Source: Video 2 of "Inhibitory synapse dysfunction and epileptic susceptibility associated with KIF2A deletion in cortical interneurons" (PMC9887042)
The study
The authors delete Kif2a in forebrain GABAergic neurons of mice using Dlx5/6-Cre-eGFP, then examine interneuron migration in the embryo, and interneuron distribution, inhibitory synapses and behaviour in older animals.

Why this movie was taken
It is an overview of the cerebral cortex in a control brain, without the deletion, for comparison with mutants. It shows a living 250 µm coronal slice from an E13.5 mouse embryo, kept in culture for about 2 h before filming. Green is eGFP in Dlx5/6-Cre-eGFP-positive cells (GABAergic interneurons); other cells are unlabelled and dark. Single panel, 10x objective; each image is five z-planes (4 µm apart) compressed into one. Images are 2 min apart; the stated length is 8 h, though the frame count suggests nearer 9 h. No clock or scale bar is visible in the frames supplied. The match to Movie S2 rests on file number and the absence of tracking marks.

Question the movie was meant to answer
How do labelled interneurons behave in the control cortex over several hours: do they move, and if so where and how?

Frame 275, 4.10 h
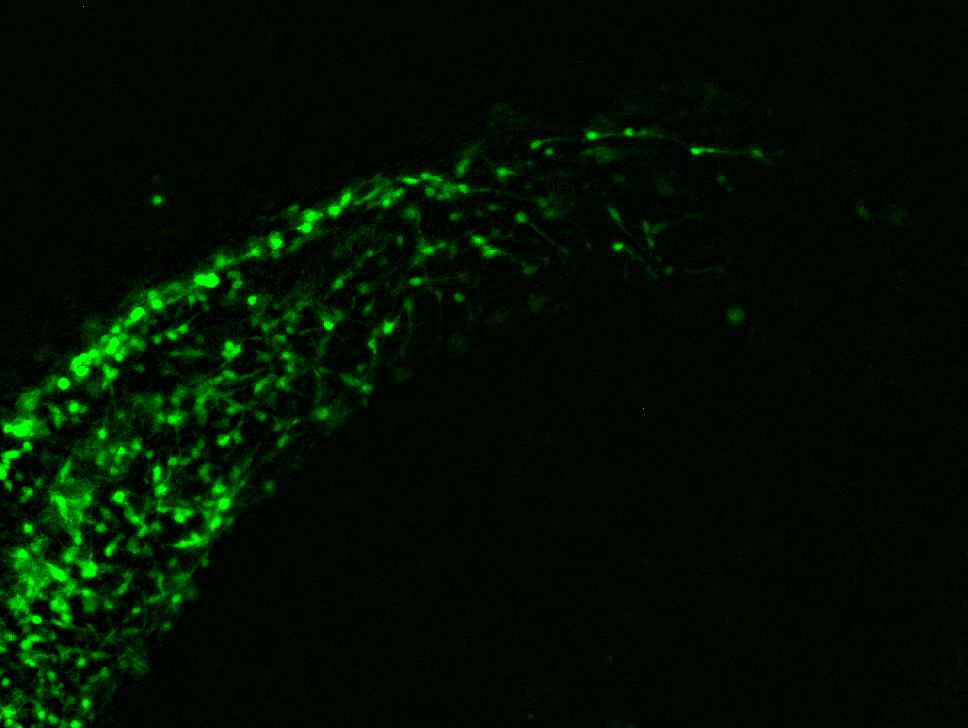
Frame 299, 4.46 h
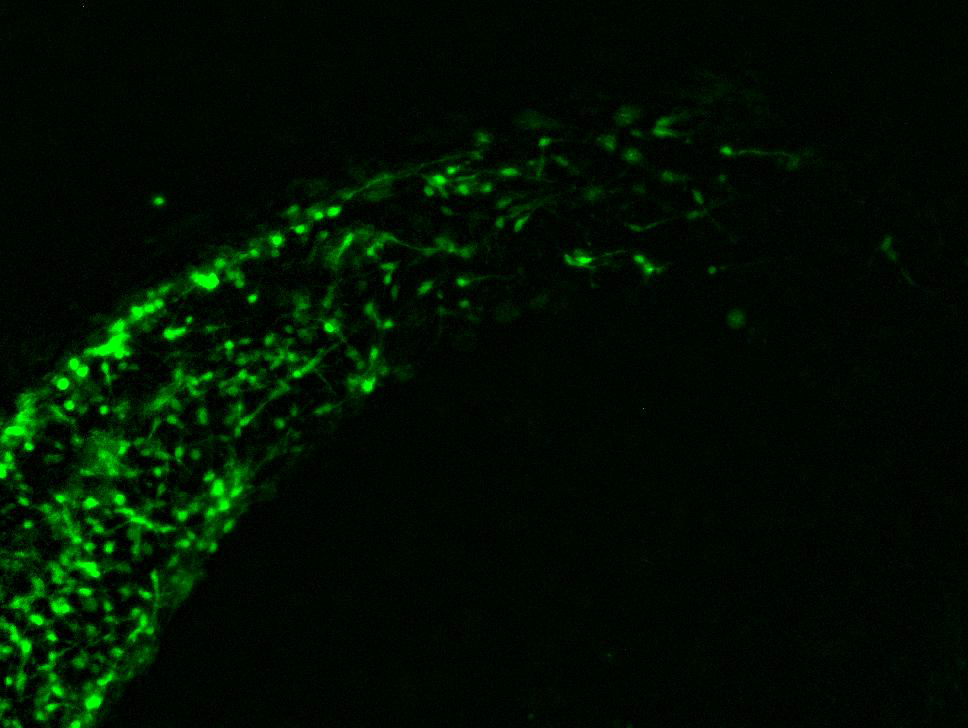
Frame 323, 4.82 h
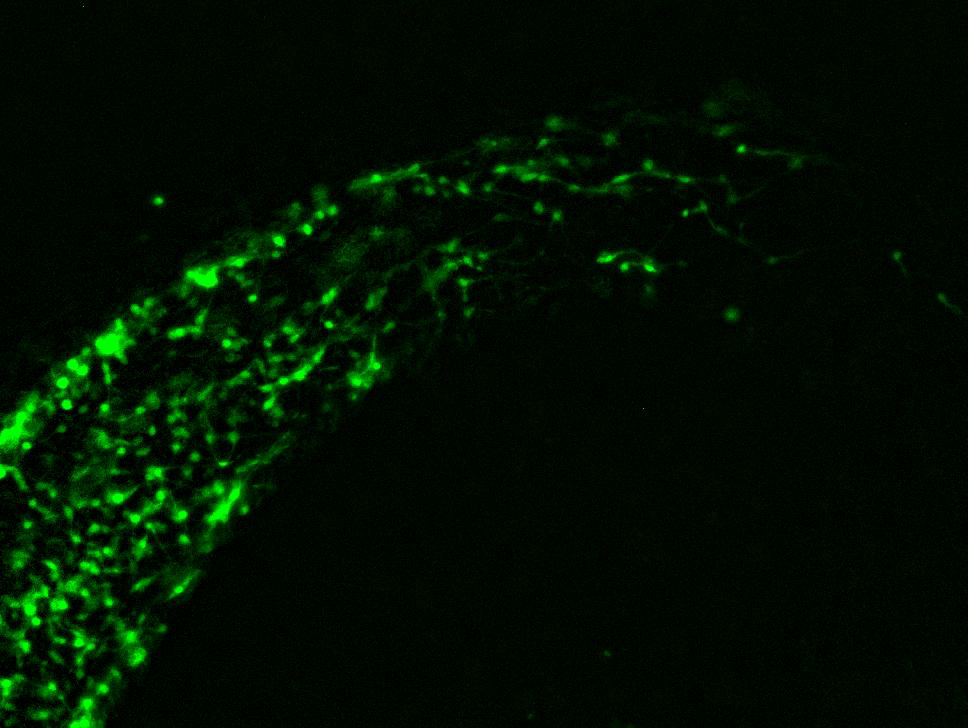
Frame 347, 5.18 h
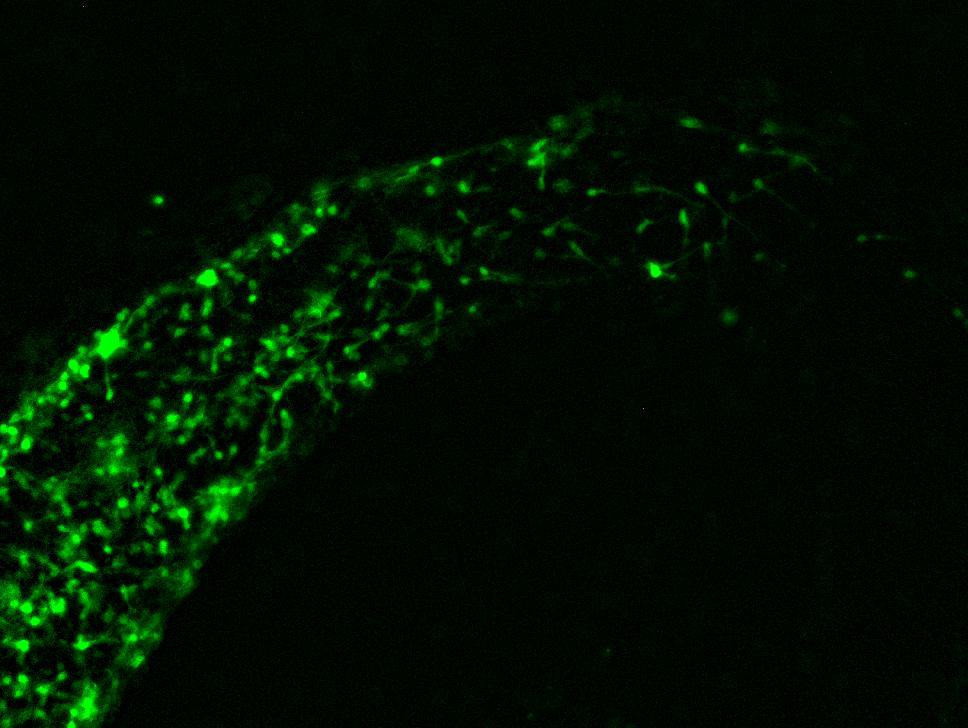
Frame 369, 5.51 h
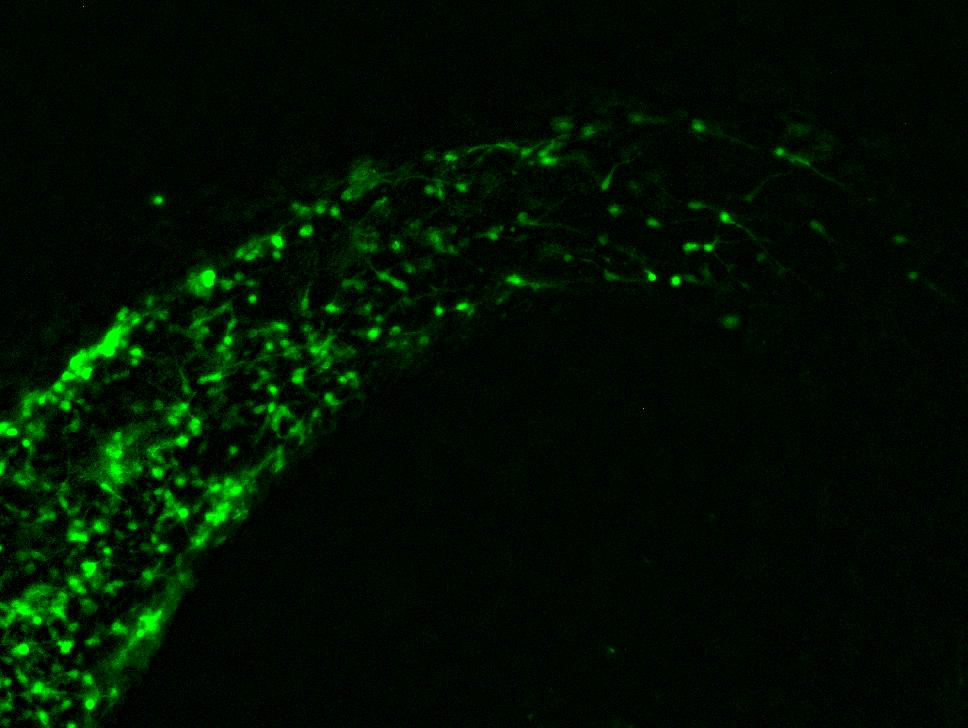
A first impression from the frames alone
Inward exits from the superficial stream may recur at one fixed stretch of the dorsal arc. Seen: processes hang from the stream and somata follow them inward at about 3.8-4.1 h. Curved inward-pointing cells reappear at roughly the same arc position near 5.0-5.2 h, and processes span inward there again around 6.2-7.4 h. By the later times different cells occupy the place, and a bright knot of somata sits above it at 7.0-7.4 h. Known: interneurons leave tangential streams at times set partly by chemokine signalling. Inference: a local gate, such as a vessel, a gap in the forming plate or a cue boundary, may favour exit here rather than each cell switching at a random place. Against this, the crest is also where cells are sparse enough to see exits.

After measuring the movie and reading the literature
Surface-stream exits show no clear fixed gate
In one slice of embryonic mouse cortex, young inhibitory neurons do drop inward from the surface stream, but the 14 inward moves found are no more concentrated at the suspected spot than cell density predicts, and other cells climb up into the stream as well.

What the data cannot do comes first. There is one control slice: Video 3 is the same slice with tracks drawn on it, and the mutant in Video 4 has too few superficial cells to score. No vessel, cortical plate or chemokine label exists, so no mechanism is testable. With 14 events, a two-fold excess of exits at one place would be detected only 36% of the time, a five-fold one 91%.

Within those limits, inward movement is real. Around frames 250-276 two cells of the superficial stream point a process inward and their bodies follow, about 70 and 100 pixels deep. The stage is stable and no frames repeat.

The two later episodes only resemble this in stills. The curved cells near frames 335-350 reach the spot along a path already 45-60 pixels beneath the stream, so they are turning at mid-depth, not leaving it. Around frames 376-474 events are mixed: a track climbs to the place where a bright cell then waits, another rises there, and one cell clearly leaves the stream, further along. The bright knot lies beside these moves, not above them.

I listed movements below the stream, added three by eye, and compared their positions with stream cells present at the same time. The claimed stretch holds 5 of 14 inward moves against 3.3 expected (p about 0.2). Widening it to include the first exit gives 7 of 14 against 4.6 (p=0.14), an excess in the direction of the claim. Counting only moves that start within the stream gives 2 of 8, or 4 of 8 widened, against 2.0 and 2.7. No window along the arc is unusually crowded (p 0.78-0.91). Cells also move outward into the stream: 7 by the strict rule, against 5 automated inward moves by the same rule. Thus a strong gate is unlikely, while a two- to three-fold preference remains possible.

The paper counts cells in bins and tracks mid-cortical cells for speed and direction; neither Fig. 3 nor Fig. S2 maps exits. By eye its 360-minute panel matches frames near 200-217 rather than 401, so the hours quoted are probably about half the true ones. Inward diving and turning back in this reporter line were described in 2007 (PMC1950908), and exits from the superficial stream have been measured live (PMC12290092).

Best reading (inference, about 75%): ordinary two-way exchange between stream and deeper wall, noticed at the crest because cells there are sparse.

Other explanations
1. Fixed local gate or moderate local preference (vessel, plate gap, cue edge). For: 5-7 of 14 exits in the stretch over frames 249-510; slight excess. Against: p 0.14-0.63 by definition used; the three episodes are not all stream exits; the place is not one spot (s about 325-480). A strong gate (5-fold or more) is unlikely (power 0.91); 2-3 fold cannot be excluded. About 10%.
2. Exit zone travelling with the front. For: exits shift dorsally with time (rho 0.45), as do the stream cells. Against: p=0.11; late exits still occur laterally (s330 at frame 431, s254 at 467). About 15%.
3. Visibility: sparse crest, and a shallow projection of five planes. Explains why the eye goes to the crest; cannot explain exits A, B and F, whose somata are followed across frames. A contributor to the impression, not a full alternative. Lateral undercounting would favour a false hotspot; its size was not measured.
4. Drift or spliced frames: excluded.

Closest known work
Nearest: PMC1950908 (Yokota 2007; passages opened): live E16 Dlx5/6-cre-IRES-EGFP slices; interneurons dive inward past the plate, turn back and move in many directions, and some marginal-zone cells change course at radial glial endfeet. Same: reporter and two-way radial movement. Differs: E16; in the passages read, no map of exits along the arc. 
PMC12290092 (Dnmt1, 2025; passages opened): E14.5 slices filmed 20 h; SST mutant cells leave the superficial stream for the plate more often than controls. Measures frequency, not place. 
PMC3287125 (Foxc1 meninges, 2012; passages opened): in mutants, lost meningeal Cxcl12 coincides with the disrupted superficial stream; a local cue could matter, but mutant and fixed tissue. 
PMC3236753 (neonatal marginal zone in vivo; only abstract opening seen). 
Left as new: only a density-corrected exit map for one slice, with a negative and under-powered result.

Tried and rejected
Trackers in checks fragmented fast cells and failed the positive control (visible exit B), so their counts were dropped. The straightened-band tracker found exit A, still missed B; supplemented by colour-coded projections and seeded minimum-cost paths. Those paths can jump where the soma dims (minimum intensity 6-17 in B, E, F, Out1, OutX, OutY), so they were used only where images agree; the Out1 path was not used. My first draft said a two-fold excess would be detectable and that no bias favours the claim; a check shows power of only 0.36 and a non-significant excess, and both statements are withdrawn. Video 4 could not be scored.

